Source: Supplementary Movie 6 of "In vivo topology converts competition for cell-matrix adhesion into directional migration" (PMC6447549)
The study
The authors ask how cephalic neural crest cells of Xenopus laevis integrate a proposed positive signal, the chemokine Sdf1, and a proposed negative one, Semaphorin 3A (Sema3A), using cultured explants, single cells and embryos.

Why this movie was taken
It is part of a stripe assay that presents both signals at once. Three examples are shown side by side. In each, a neural crest explant is cultured on a fibronectin stripe next to a fibronectin plus Sema3A stripe. A bead soaked in Sdf1, held by silicone grease, sits in the Sema3A stripe; the green label SDF1 marks this source. The red line is not explained but presumably marks the stripe border, with Sema3A on the bead's side (right). The dark band near the top is not identified. Images are greyscale, apparently transmitted light, with no fluorescent marker described. 10X objective, one picture every 5 min, duration 6 h; no scale bar is given. The file opens with a title card, and overlaid text gives the authors' own reading.

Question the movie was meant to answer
How do neural crest cells move relative to the stripe border and the Sdf1 source over time?

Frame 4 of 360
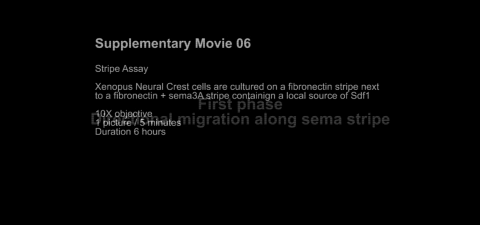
Cephalic neural crest cells are the subject here: a migratory population that leaves the dorsal neural folds of the *Xenopus* embryo and moves ventrally in streams. Earlier work shows how an explant normally spreads. Its cells grip fibronectin through integrins, push out Rac-driven lamellipodia at free edges, repel one another on contact, and stay grouped through transient N-cadherin junctions and C3a-based co-attraction. Sdf1, made in the embryo by neighbouring placodes, acts through Cxcr4 to stabilise protrusions and raise Rac1 activity. Sema3A, acting through neuropilin and plexin receptors, is known to restrain Rac1, protrusion and spreading, and it helps keep crest out of forbidden territory.

The assay sets these inputs against each other, because the Sdf1 bead lies inside the Sema3A stripe. Cells on plain fibronectin could be held at the border, could travel along it while biased by Sdf1, or could cross if attraction, probably by restoring adhesion and protrusion, outweighs inhibition.

No cells are visible yet, so the explants' starting state cannot be judged. The frame holds only the title card, with a caption fading in that announces a first phase of directional migration along the Sema3A stripe. That is the authors' reading, still to be tested against the cells.

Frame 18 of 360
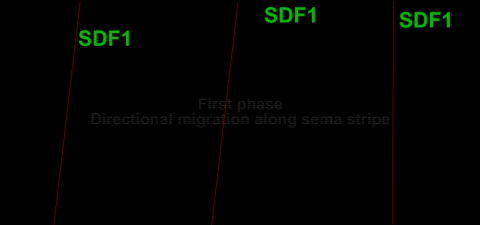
The neural crest cells are still out of sight, so this interval says nothing about their behaviour. What has appeared is the layout each explant will face: a presumed stripe border, with the Sdf1 source marked on the Sema3A side and toward one end of that border.

This geometry matters for the readout. If Sdf1 spreads from the bead as a gradient, a cell on plain fibronectin would sense a component running along the border and another pointing across it. Cells blocked by Sema3A but still responding to Sdf1 should therefore slide along the border toward the level of the source, whereas repulsion alone should give no consistent direction along it. The source seems set farther from the border in the middle example than in the other two, although labels place the beads only roughly. That could alter how strongly Sdf1 reaches cells at the edge.

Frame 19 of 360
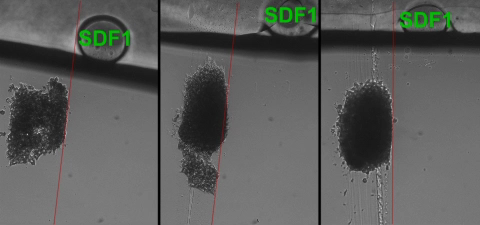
The neural crest explants start as compact, cohesive groups on plain fibronectin, and in all three their Sema3A-facing side already lies along the presumed border with almost no cells beyond it. Cells on the other sides form a ragged fringe, and a few sit loose on the fibronectin. That contrast fits Sema3A denying border cells adhesion and protrusion, but explant placement could also produce it, and this first view shows no movement.

The explants are not equally spread. The third is an opaque oval, probably several yolk-rich cell layers thick, while the first is more translucent with a thin patch inside, and the middle one has a flatter lobe on the end away from Sdf1. Such a lobe makes any later shift toward the source more telling.

The beads confirm that the middle source is farthest from the border. The dark band is probably the grease edge holding them, which may shape how Sdf1 reaches the cells.

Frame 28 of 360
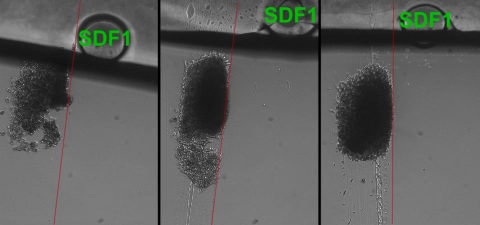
The neural crest groups now move collectively along the Sema3A border toward Sdf1. This is translation rather than even spreading: in the third explant the front advances and the rear follows, while the spots on the substrate behind it stay put. Its leading edge becomes skewed, with border-side cells furthest ahead, as expected if they sense Sdf1 most strongly but are denied the direct route. All three groups keep a straight flank with almost no cells across the line, which strengthens the case for a Sema3A barrier over mere placement.

The middle explant's front bristles with cells toward the source as its dense body advances, while its rear lobe flattens but lags.

The first group advances along its border side into the dark band and thins as it spreads. Its rear then tears open between one picture and the next, leaving a dense, blunt-ended mass at the border. The other two groups advance only by an ordinary step at that moment, so no time was skipped and the tear was fast. That suggests tension release or a local contraction, with rear adhesions or cell junctions failing as the front pulls, rather than ordinary crawling.

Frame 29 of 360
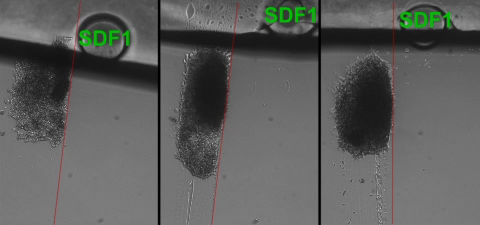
The first neural crest group has resealed its torn rear and carried its front to the level of the Sdf1 source. Cells now emerge past the dark band beside the bead, yet they stay on the fibronectin side, so being close to Sdf1 has not visibly overridden Sema3A. Behind them, cells have filled the holes and form a thin, continuous sheet along the border as the dense mass shrinks. Flattening of piled-up cells into free space probably supplies this sheet, with N-cadherin contacts and co-attraction perhaps holding it together.

The other groups also translate: the middle one closes its notch and pulls its rear lobe forward, and the third tapers into a point toward the source while its far side fans out on fibronectin.

All three groups jump together here by two to three times their usual step, so recording time was probably skipped. The tear came before this gap, so its speed stands. It is the healing whose speed cannot be judged, although the damage was certainly reversible.

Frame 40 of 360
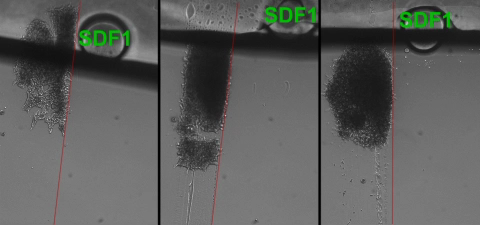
The first neural crest group has run past the level of its Sdf1 bead without crossing to it. Its border-side cells form the longest lobe, separated by a cleft from a second lobe farther out on fibronectin. A local gradient alone should stall cells level with the source, so this overshoot probably reflects persistence, contact repulsion from cells behind, or Sdf1 too uniform nearby to steer them.

Its rear retreats more slowly. The trailing edge first draws into a smooth concave arc, then breaks into holes and fingers, as expected if cells stay anchored while their neighbours pull forward.

The middle group's dense body enters the dark band while its rear lobe barely moves, so a gap reopens, leaving the lobe nearly detached; its earlier closure was temporary. Weaker Sdf1 sensing or failing junctions could explain this.

The third group's pointed front broadens and bulges away from the border as its rear edges forward. A few border cells touch the line, but none migrates beyond it.

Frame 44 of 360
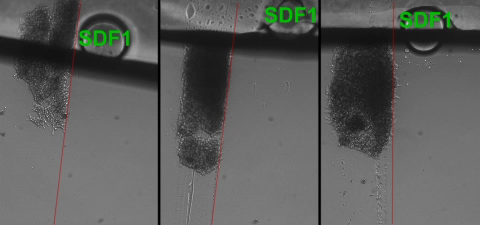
The third neural crest group is now stretching along the border in both directions rather than simply translating. Its front broadens into the dark band while its rear creeps back away from Sdf1 into a point beside the border, so the forward-moving rear I noted earlier did not last. A straight, taut-looking edge between its rear corners suggests cells held under tension between anchored points. Thick tissue flattening onto fibronectin and confined by Sema3A probably explains this elongation.

More border cells in this group now push fine protrusions just over the line, mainly on the flank nearer the bead. Their bodies stay behind, so this is probing, perhaps favoured by Sdf1, not crossing; a slightly misplaced line could mimic it.

The first group's outer lobe catches up with its border lobe, narrowing the cleft, while a rear hole opens and is largely bridged. The middle group's lagging lobe reconnects mainly on the side away from the border, but spreads slightly backward. Cohesion is being repaired without the rears following promptly.

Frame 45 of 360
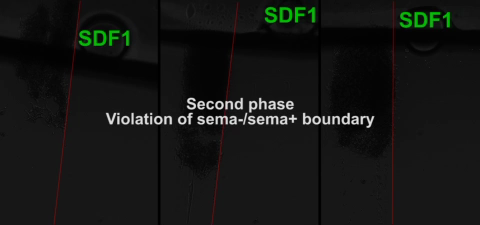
The neural crest groups have not visibly moved: their dimmed outlines sit where they were, still on the fibronectin side of the border. The darkening comes from a caption announcing a second phase in which the Sema3A boundary is violated. That is the authors' reading; so far I have seen only fine protrusions over the line, mostly in the third group.

The first phase therefore ends with the barrier essentially intact, even where the first group passed its bead. If cells now cross, something must shift the balance. Sdf1 could restore Rac activity and adhesion enough to offset Sema3A, probably once cells have been near the source for some time. Alternatively, crowding could push them over, or the Sema3A coating could weaken with age or be masked by matrix the cells deposit.

Where they cross should help: entry concentrated near the bead and aimed at it would favour Sdf1, whereas entry all along the flank would favour crowding or a failing coat.

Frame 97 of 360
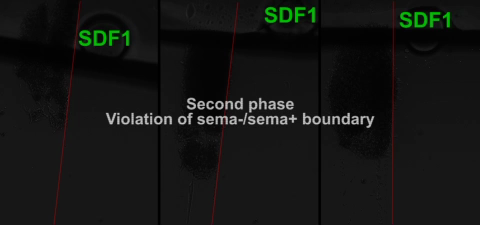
The neural crest groups hardly change over this interval, because a still is held beneath the caption and the recording moves on by only about one picture. The stillness therefore says nothing about whether cells have slowed, and the announced violation is not yet a clear invasion.

The held state still shows where the barrier is weakest. In the third group the border flank sits slightly over the line on the half nearer the bead, while its rear flank stays behind it. That bias favours Sdf1 locally offsetting Sema3A over a coating that fails everywhere, although crowding in this thick group could also push cells outward.

The middle group, including its distant rear lobe, and the first group still stop at the border, the first even beside its bead, so proximity alone does not ensure crossing. The dimming hides fine protrusions, making small crossings uncertain.

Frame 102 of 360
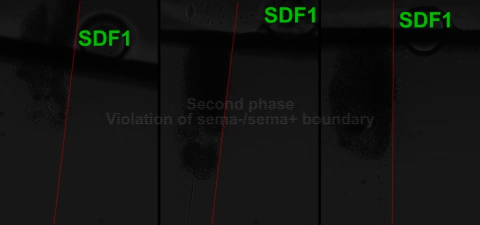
The neural crest groups do not move here: one still picture stays on screen while the caption fades, so no biological time passes. The third group's bead-side flank still sits slightly over the line, and the first group, although beside its bead, and the middle group's rear lobe still stop at the border.

The second phase therefore begins with Sema3A still holding back most border cells. Because the picture is held, the pause is not evidence that cells stopped migrating, and it cannot separate local Sdf1 rescue of adhesion and protrusion from crowding in the thick third group.

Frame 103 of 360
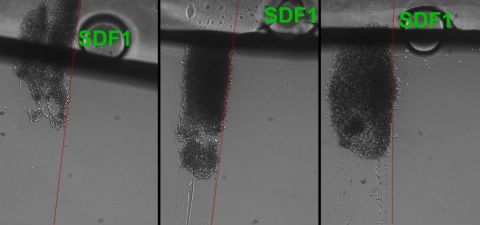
The third neural crest group has begun to breach the Sema3A border: with the caption gone, a shallow bulge of cell bodies, not just protrusions, lies beyond the line, only about one cell deep. This is the picture that was held under the caption, so the breach had already begun there.

The breach is cohesive, with border cells advancing as a front still joined to the dense tissue behind. It lies on the bead-side half but does not peak at the point closest to Sdf1, and its fine protrusions point mostly straight across rather than toward the bead. Sdf1 may be restoring enough Rac activity and adhesion for entry, while pressure from the thick tissue probably adds to it. The similar bristling on the opposite flank supports that outward push.

The middle group only probes its border, and the first still stops at the line beside its bead, so the barrier is failing locally rather than everywhere.

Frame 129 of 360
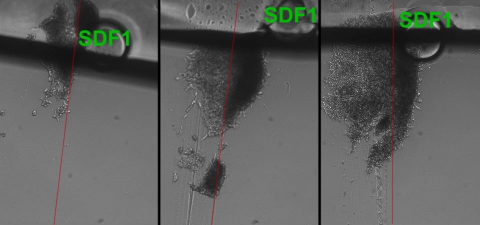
The neural crest groups now cross the Sema3A border en masse, so the breach is no longer confined to the third explant. In the middle one, a shallow bulge first appears along the bead-side half, then advances fastest toward the bead end and swells into a thick front, while the tissue left on fibronectin thins to a translucent sheet. The third sends a dense band across to its bead, and the first group's border lobe darkens, then rounds over the line just past its bead as its rear shrinks.

This transfer of tissue toward Sdf1 weakens my crowding explanation. Sdf1 probably restores enough Rac activity and adhesion for movement, and the front bristles with protrusions. Yet the invaders stay heaped while cells on fibronectin flatten, perhaps because Sema3A still limits spreading and cell-cell adhesion dominates.

The middle group's rear lobe has detached and compacted against the border, barely overlapping it, and a small cluster stays behind on fibronectin. That fits crossing that weakens with distance from Sdf1, although the lobe's shift toward the line could reflect weak sensing.

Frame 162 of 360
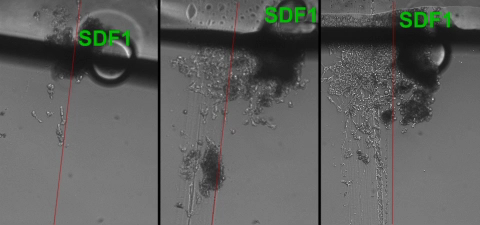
The invading neural crest cells now gather at their Sdf1 sources, which makes crowding a poor explanation because they leave open fibronectin behind. In the middle explant the dense crescent pulls clear of the border and condenses near the bead, trailing a translucent sheet across the line. In the third, the dense band separates from the sheet on fibronectin, packs around the bead and breaks into clumps. The first group's mass shifts around its bead, leaving a few cells along the border.

Cohesion fails as the groups advance. The trailing sheets fragment into single cells, probably because pulling from the front and contact repulsion outweigh N-cadherin junctions. Some of the middle group's cells now scatter within the Sema3A stripe, so invaders do not all stay heaped as I said.

The middle group's detached lobe briefly bristles over the line, then stretches along it mostly on fibronectin. Sema3A therefore still restrains cells far from Sdf1, arguing against a general loss of the coating.

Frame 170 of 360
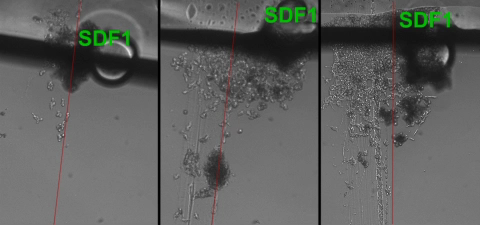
The neural crest cells now spread within the Sema3A stripe, so the condensation I described near the middle bead was temporary. There the dense crescent shrinks toward the dark band while the tissue around it opens into a loose, continuous carpet of separate cells. Sdf1 probably lets these cells regain substrate adhesion, and contact repulsion then disperses them.

The third group shows the opposite balance. Its cluster below the bead splits, and one clump moves away from the source, tethered by a strand of elongated cells. The strand then breaks, and the clump rounds up beside the border. This looks like weak adhesion to Sema3A with cell-cell cohesion dominating, so attraction does not hold every invader. Meanwhile, the mass at the bead broadens around it.

The first group pushes a dense lobe back along the border, away from its bead. The middle group's distant lobe compacts into an oval straddling the line, trailing cells on fibronectin. Sema3A exclusion there is therefore weaker than I argued, though the lobe still barely spreads.

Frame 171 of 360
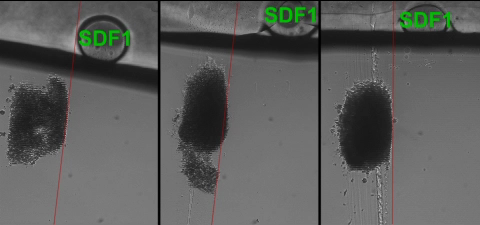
The neural crest cells have not regrouped: the movie has restarted, and each explant is back in its compact starting state on plain fibronectin with a bare Sema3A stripe beside it. Scattered cells could not reassemble in one step, so this is no biological reversal.

The side-by-side states do show the net outcome. The dense bodies of the middle and third groups shifted toward Sdf1, and many of their cells entered territory that began empty. The middle group's far lobe ended almost level with where it began, moving only sideways to straddle the border, as expected if guidance weakens with distance.

The comparison also corrects my treatment of the sources as fixed. The first and third beads began behind the dark band but ended overlapping or below it, nearer the cells. Cells adhering there may have pulled them, or the grease may have slipped. Either would change Sdf1 delivery and could have aided crossing, so invasion cannot be credited to a stationary gradient.

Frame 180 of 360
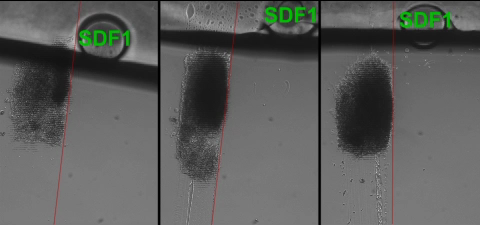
The neural crest groups again move collectively toward Sdf1 along the Sema3A border. This is the same recording replayed, so it adds no independent confirmation, but it clarifies the order of events. In the first group, a small internal hole opens and closes as cells flatten over fibronectin, and the border-side front enters the dark band before the rear gives way. That order keeps front-led pulling on cell junctions or rear adhesions plausible. The replay blends the torn state with its neighbours, but the first showing gave it cleanly as a single picture. Cells next appear to cover the gap again, across the skip in recording, while a dense mass persists beside the border.

The middle and third groups also advance, with border flanks held at the line and the third front tapering.

The third bead already slips below the dark band while this group is visibly short of it. My suggestion that adhering cells first pulled this bead is therefore unlikely; slipping grease is more probable. The source thus moved closer before invasion, possibly raising local Sdf1, yet the border still holds.

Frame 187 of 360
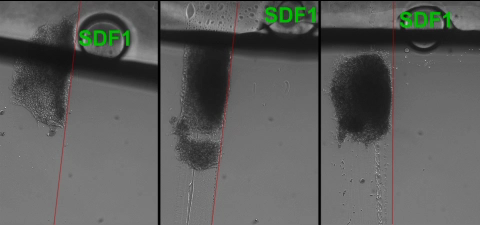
The neural crest groups keep advancing along the Sema3A border, but front and rear are now poorly coupled. The first group's front emerges well past the dark band and draws level with its bead without turning toward it. Its outer rear pulls in faster than its border side, drawing the trailing edge into a smooth concave arc, probably under tension between adherent corners. In other work, Xenopus neural crest clusters moving toward Sdf1 contract an actomyosin cable at their rear (PMC12822358), which could shape such an arc, though no actin is visible here. A small trailing piece pinches off at the border-side corner and rounds up across a visible gap, then closes back on the corner. Co-attraction, or a strand too thin to see, could recover it.

In the middle group, the dense body enters the dark band and its link to the rear lobe thins to a bridge on the side away from the border. The lobe edges forward and compacts, suggesting weak attachment and strong cohesion rather than failed movement.

The third group's tapered front blunts and stalls while its rear catches up, so the group shortens and widens onto fibronectin. Its bead slips a little closer without touching cells, which further supports slipping grease, yet the border holds.

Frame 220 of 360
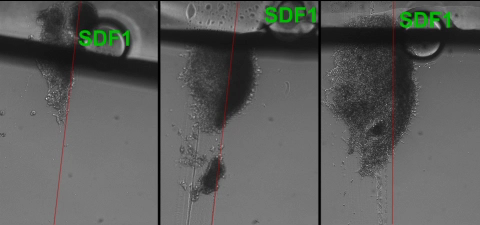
The neural crest groups now switch from sliding along the Sema3A border to crossing it, and this undimmed replay shows the order. In the third group the thick core first flattens, then fine protrusions reach over the line, a mid-flank bulge of cell bodies follows, and finally tissue piles into a dense band that meets the bead. The core thins while the fibronectin side keeps nearly all its bulk and its opposite flank also widens, so spreading pressure could still explain the first shallow bulge. Afterwards the fibronectin side loses tissue as the Sema3A side gains it, a one-way transfer that pressure alone explains poorly. A dark internal clump shifts toward the border about as far as the front advances, so cells well behind the edge move too, probably coupled by junctions.

The middle group crosses along its bead-side half, fastest at the bead end, while its rear lobe detaches, compacts against the line and leaves loose cells behind. The first group's border lobe crosses only after earlier sitting level with its bead. Similar timing in all three suggests a delayed change: accumulating Sdf1, altered responsiveness or a weakening Sema3A coat.

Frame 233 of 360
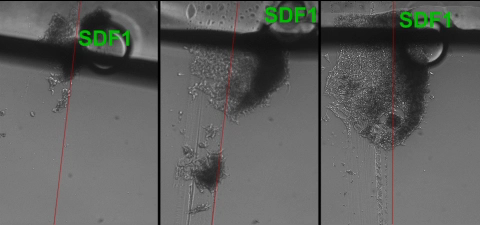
The neural crest groups now pull their bulk off the border toward Sdf1 while the cells left behind thin out. In the middle explant, the dense crescent's inner edge leaves the line midway through, and its front skews toward the bead. A translucent sheet follows across the line, so cells on Sema3A can flatten here. Heaping at the front therefore probably reflects convergence on Sdf1 more than the Sema3A-limited spreading I suggested.

Strands and single cells peel off this sheet's outer edge, as expected if pulling outpaces junction repair. The detached rear lobe fans out on fibronectin but still stops near the line, arguing against a uniformly failing Sema3A coat.

The third group stays more coupled: its tail draws up toward the border, its notch fills, and the internal clump rounds up on the line as the dense band curves below the bead.

The first group's rear tongue breaks into loose cells. Its bead slips toward the band's lower edge while the dense mass already abuts it, so cells pushing it, as well as grease failure, is possible.

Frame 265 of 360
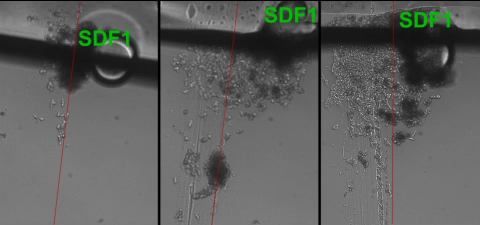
The neural crest groups lose cohesion after reaching Sdf1, resolving into dense cores near the beads and many separate cells. In the middle explant, the crescent first draws toward the dark band, then its outer edge breaks into clumps and a loose carpet spanning the border. Many carpet cells look rounded, so Sdf1 need not have fully restored their adhesion; weakened junctions, contact repulsion or declining health could also separate them.

In the third group, the dense band bends and tears just below the bead. Its upper part packs around the bead, while the lower part fragments and one small piece slips back near the border. Pulling toward Sdf1 probably strains a weakly anchored tail.

The middle group's distant lobe compacts while shifting onto the line, suggesting cohesion outweighs spreading there.

The first group's bead slips early in this interval, then nearly stops before the neighbouring lobe bulges out along the border. The lobe is therefore not simply following a moving source; tissue rearranging around the bead, or weakened hold on it, is more likely.

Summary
Neural crest cells adhere to fibronectin and move as cohesive groups. Other work shows that Sdf1, acting through Cxcr4, stabilises protrusions and raises Rac1 activity at the free front (PMC2913244), whereas Sema3A lowers Rac1 activity and blocks dispersion (PMC8714065). Here the groups first travelled along the Sema3A border toward the level of the Sdf1 source, then crossed toward it.

The same recording plays three times (frames 19–170 with a still held under the caption, then 171–265, then 266–360), so the passes are not independent evidence. One pass holds 95 distinct pictures, more than 6 h at one per 5 min allows, and time was probably skipped between frames 28 and 29. Stages are therefore safer as fractions of a pass. For the first quarter or so, border flanks held while the groups advanced, with the first group passing its bead without turning (frames 19–44, 171–187). The third group breached shallowly just after that (frame 103), and the middle and first groups crossed at nearly two-fifths. All three had sent dense tissue across by just over half (frames 129, 220). By two-thirds, masses were converging on their beads (frame 233), and gathering continued late in the pass (frame 162). At the end, dense cores lay near the beads, while trailing tissue had broken into loose cells and clumps (frames 170, 265).

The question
The movie answers this partly. Its description of movement is clear: the groups slide along the border toward Sdf1 (frames 19–44, 171–187), then cross it and gather at the source (frames 103–162, 220–265). Cells far from Sdf1 respond weakly, as the middle group's rear lobe only straddles the line.

The cause is less certain. Directional crossing favours Sdf1 overcoming Sema3A inhibition, and empty fibronectin left behind argues against crowding alone. This movie shows no group without Sdf1. In the companion Supplementary Movie 5, explants with no bead or a PBS bead mostly stay on fibronectin and let only scattered cells cross late, whereas Sdf1 beads draw in cohesive sheets or clusters. That argues against general coat failure as the main cause, though the barrier is not absolute. Stripe and gradient are not visible, and the first and third beads move.

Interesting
1. Crossing is delayed. The first group reaches its bead's level well before entering the Sema3A stripe (frames 40, 187, then 129, 220). Cells may need accumulated Sdf1 signalling or a changed response to Sema3A. The delay is clear, its cause is not. Test: add fresh explants to aged stripes, fix the beads, and image a Rac biosensor.

2. The middle group's rear lobe detaches and compacts at the border, finally straddling it, rather than spreading (frames 129, 265). Cell-cell cohesion may exceed substrate adhesion there, resembling dewetting. The shape change is certain, the mechanism moderately likely. Test: vary fibronectin density, block N-cadherin, and measure traction.

3. The groups divide into dense cores at the source and loose, often rounded cells behind, many still on fibronectin in the third (frame 265). Cells may differ in Sdf1 response, junctions may fail under pulling, or health may decline. The division is clear, its cause uncertain. Test: track labelled cells, image N-cadherin and Cxcr4, and use a death marker.

